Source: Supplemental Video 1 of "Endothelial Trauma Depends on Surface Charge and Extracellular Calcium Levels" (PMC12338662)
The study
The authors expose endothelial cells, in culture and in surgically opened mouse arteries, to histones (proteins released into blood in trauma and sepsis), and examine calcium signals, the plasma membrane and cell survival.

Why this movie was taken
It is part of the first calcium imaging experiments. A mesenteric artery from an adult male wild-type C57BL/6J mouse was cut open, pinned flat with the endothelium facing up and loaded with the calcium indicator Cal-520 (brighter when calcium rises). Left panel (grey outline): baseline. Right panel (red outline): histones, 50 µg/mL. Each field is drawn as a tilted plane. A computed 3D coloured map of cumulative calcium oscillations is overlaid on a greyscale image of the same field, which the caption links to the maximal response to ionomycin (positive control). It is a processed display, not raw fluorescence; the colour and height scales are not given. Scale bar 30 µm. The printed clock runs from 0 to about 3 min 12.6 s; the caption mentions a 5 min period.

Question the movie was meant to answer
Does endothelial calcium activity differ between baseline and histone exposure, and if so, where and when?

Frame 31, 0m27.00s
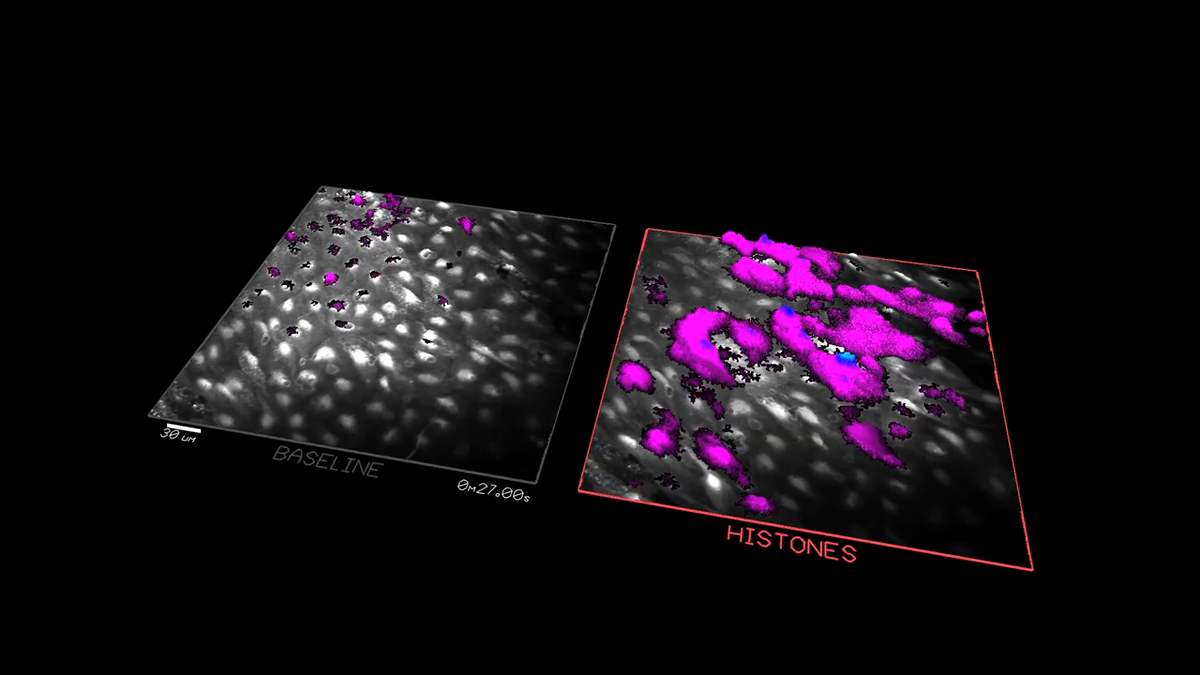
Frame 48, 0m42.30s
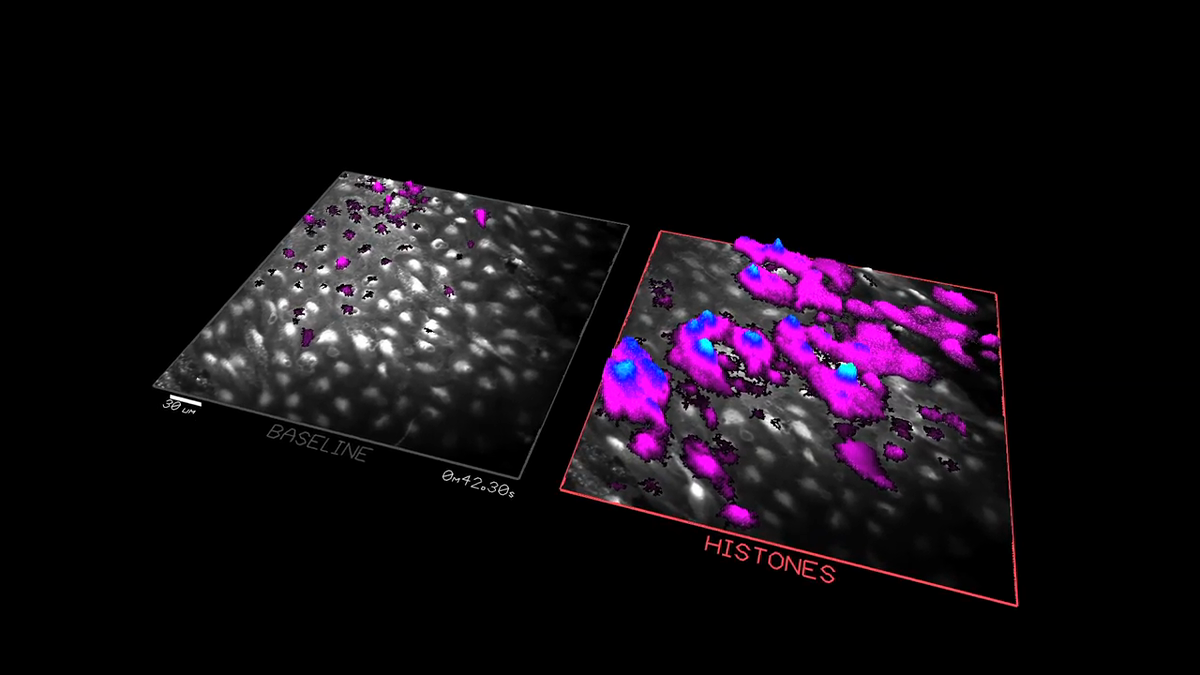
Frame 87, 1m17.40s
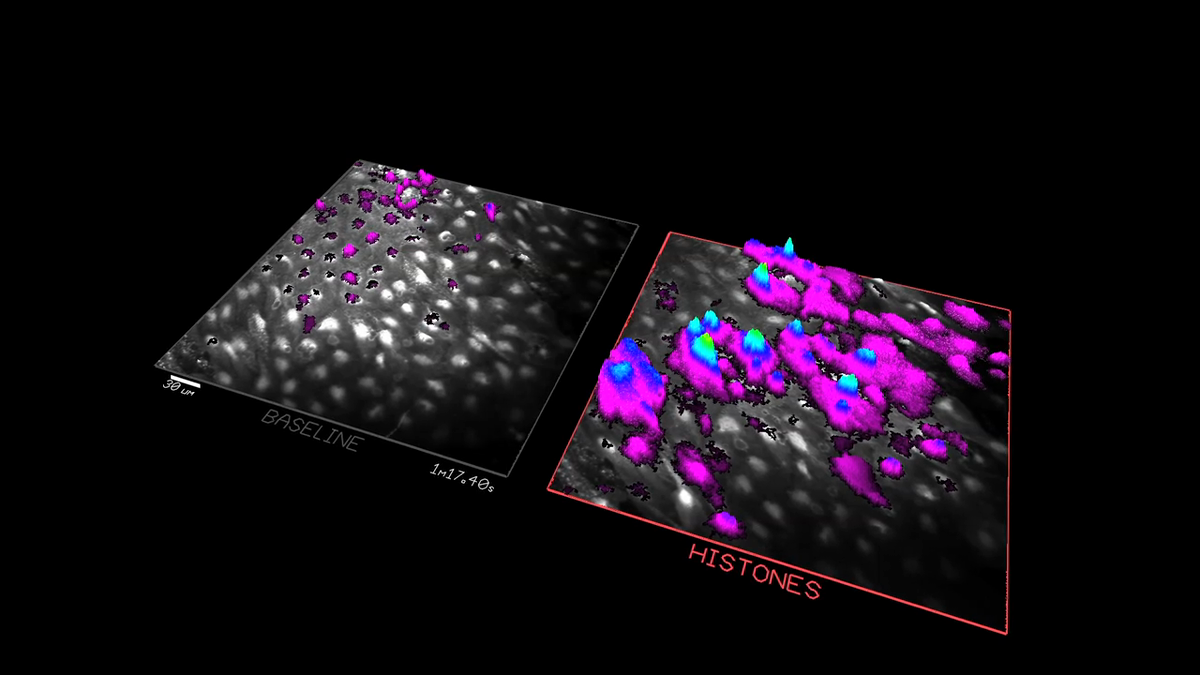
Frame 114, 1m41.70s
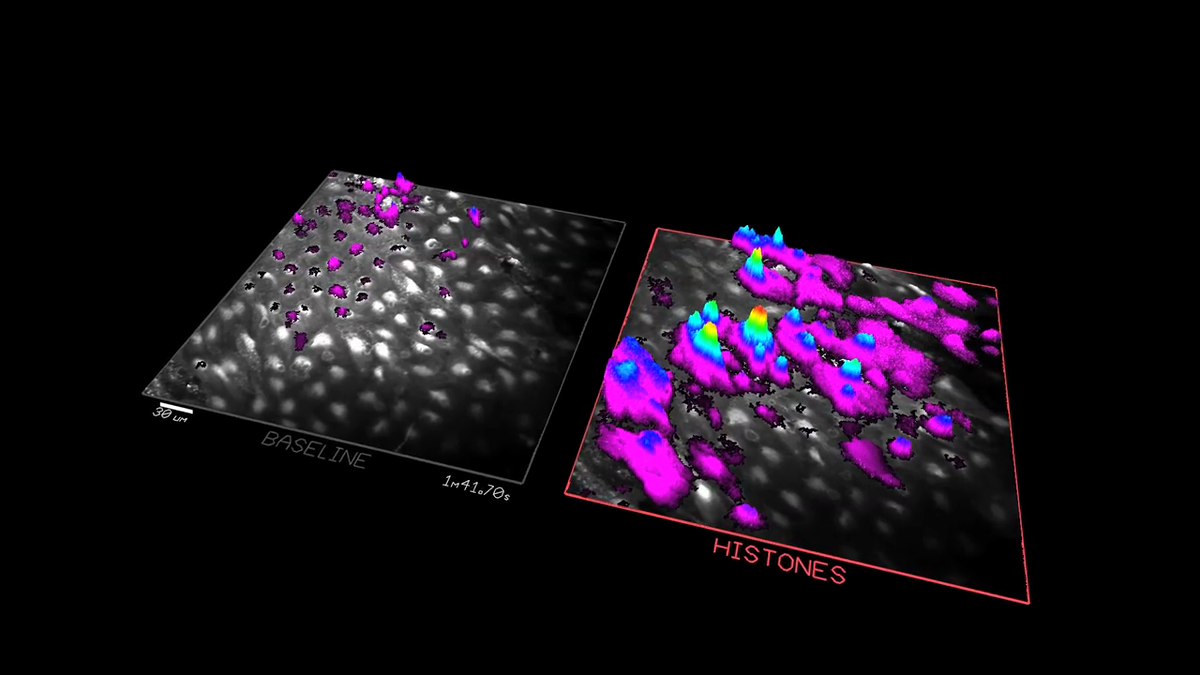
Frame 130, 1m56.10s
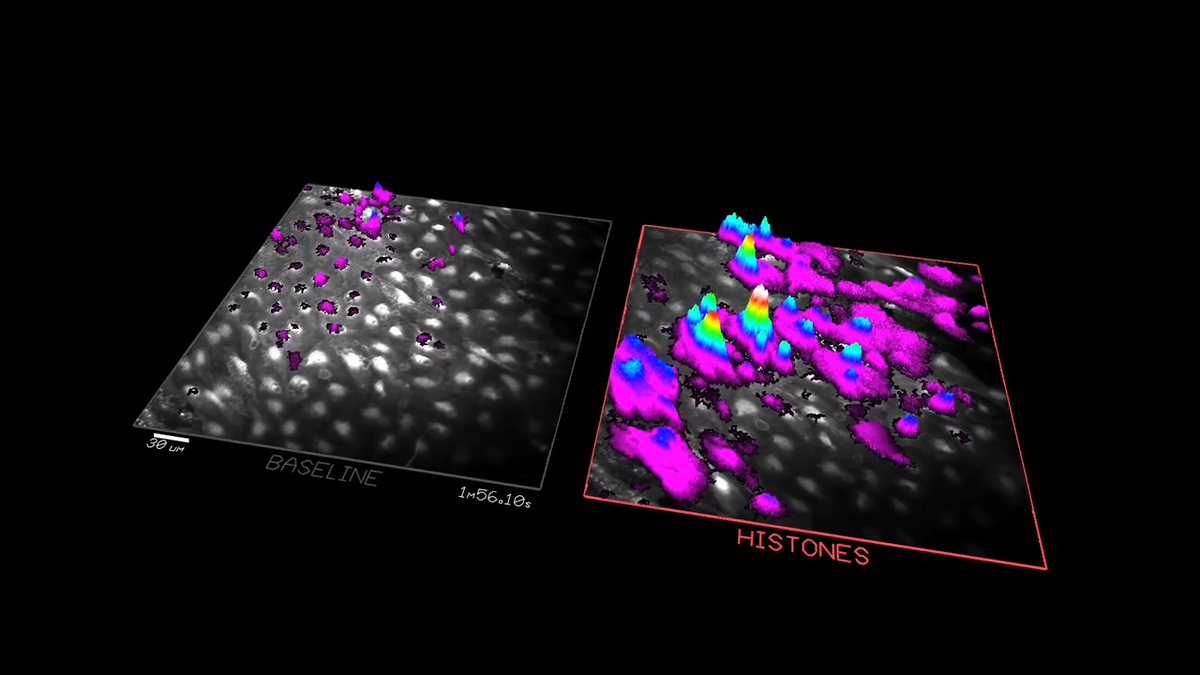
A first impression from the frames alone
Two cells of one early responding group become separate calcium oscillators whose phases slide past each other. Seen: both foci lie in the crescent that fused by about 9 s. One then starts rises near 27, 52, 80, 109, 133 and 163 s, the other near 36, 70, 98, 132 and 170 s. The lag between them moves from about 9 s to 18, 18 and 23 s, then the starts nearly coincide before separating again. They are not phase-locked although they began in one connected group. Known: IP3-driven store release can cycle at this pace, and gap junctions can synchronise endothelial cells. Inference: after the first spread, coupling is too weak to entrain the two cells, and each runs its own release-and-refill cycle. A steady membrane leak would not restart so regularly; repeated injury and repair would need to keep time. With five or six cycles each, the periods (about 27 and 34 s) are only approximate.

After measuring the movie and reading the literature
Two histone-hit artery spots pulse out of step
In one movie, two spots about 45 µm apart in an artery lining exposed to histones each switched a calcium signal on five or six times, about every half minute and not tightly in step, but the record is too short to tell independent pulsing from loose linkage.

The first reader picked two tall spots in an early crescent of active cells in a histone-treated mouse artery and said they became separate calcium oscillators with sliding phases. Raw traces and tests of coupling, stores or calcium-free solution in the artery cannot be had from this movie, so the cause is untested. This report concerns one pair of spots in one field.

I removed the camera tilt and read the height over each spot through time. The stepping is real at both: five steps at the left spot (about 35, 69, 97, 131, 168 s) and six at the right (27, 50, 80, 110, 131, 164 s), all within about 2 s of the first reader's times. Heights stay flat when the clock stops but the camera keeps turning.

The paper's colour scale is active time, so a ramp is best read as time above a threshold, 8-13 s for the large steps, and not calcium strength.

Separate clocks are plausible. Tight locking with 2 s jitter is rejected (P 0.0014), and each spot is more regular than random firing with a dead time (P about 0.01; four and five intervals). Several results point the other way. Loose locking with 4-6 s jitter fits too. The right spot's step at 131 s is a third of normal height and coincides with a large left step; without it the spots alternate one to one, and the locking test was not repeated for that case. These spots were chosen as the tallest, while four of the eight others traced show only two or three steps and another, C, is less regular. The crescent also starts as three patches whose thresholded borders merge, so 'one connected group' is weak.

The mechanism is open. Brief spikes after histones in calcium-free HEK cells (n=1) leave room for stores. The paper's gadolinium block in the artery favours entry from outside.

Figure 1 and Supplemental Figure 1, the calcium figures, show maps, totals and HEK traces but no timing between neighbouring artery cells. The general behaviour is known: in intact artery given acetylcholine, early waves break into events that do not entrain, with a few cells still linked. What is left as new is one histone example, and a mild tension between the paper's word 'irregular' and two spots that cycle about every half minute. Raw traces from many neighbours over a longer record would settle it.

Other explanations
1. Loose coupling or spill-over (about 30%). Without B's small step the foci alternate one to one (B 31, 57, 90, 123, 183; A 40, 78, 109, 146, 188), three middle lags are 17-21 s, and the phase vector length rises from 0.33 to 0.72. With all six steps, 0.33 is ordinary for independent cells (null median 0.39) but also for locking with 4-6 s jitter (P 0.08-0.25). B's small step coincides with A's large one. A third crescent spot, E, steps at 40, 66 and 93, two of which fall near an A step (40) and a B step (92); with this many events that could be chance. Against: first and last lags are only 8 and 4.5 s.
2. Irregular membrane entry or injury and repair, the authors' view (about 17%). For: the paper calls the events irregular and reports Gd3+ block, which speaks against a purely store-driven cycle; other foci are less regular or fire few times. Against: CVs 0.12 and 0.17 at A and B.
3. Display artefact (about 3%). The threshold makes the ramp-and-flat shape, but height is steady during camera motion with a stopped clock, and a threshold would not by itself give two foci different onset times.

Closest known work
Nearest opened: PMC4836367, intact pressurised artery endothelium with acetylcholine. Initial waves decouple into local events that 'did not subsequently entrain and synchronize'; a few small groups stayed linked. Same: early grouped response, then unsynchronised repeats, unclear remaining linkage. Differs: agonist, and IP3-store origin tested there. Left as new: the same pattern for one pair of foci under histones, with intervals of 22-38 s.
PMC9328419 (opened by keyword; abstract): gap-junction blockers also block IP3 calcium signals, so a blocker test would be confounded.
PMC6356355 (abstract only): histones induce calcium oscillations in AR4-2J cells, with TLR9 in the title; not endothelium.
PMC12338662 (source): histone oscillations called irregular.
The group's earlier histone papers (refs 11, 18, 19) did not turn up in the searches and were not read; they may hold similar traces.

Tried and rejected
Camera motion as the source of steps: rejected by the stopped-clock frames. Automatic peak reading at D, E, H and early A: unreliable where another peak lies behind, so not used for intervals. Inverse rendering of the height map: loses hidden and white parts, so column traces were used. Step timing in Supplemental Video 2 and the main baseline panel: left panels too jittery or foci too small. Slope as calcium strength: not used, because A and B slopes are similar and the paper's scale is active time; slopes at other foci vary more (0.001-0.009), mostly from noisy small steps, so equal slopes are not claimed for them.

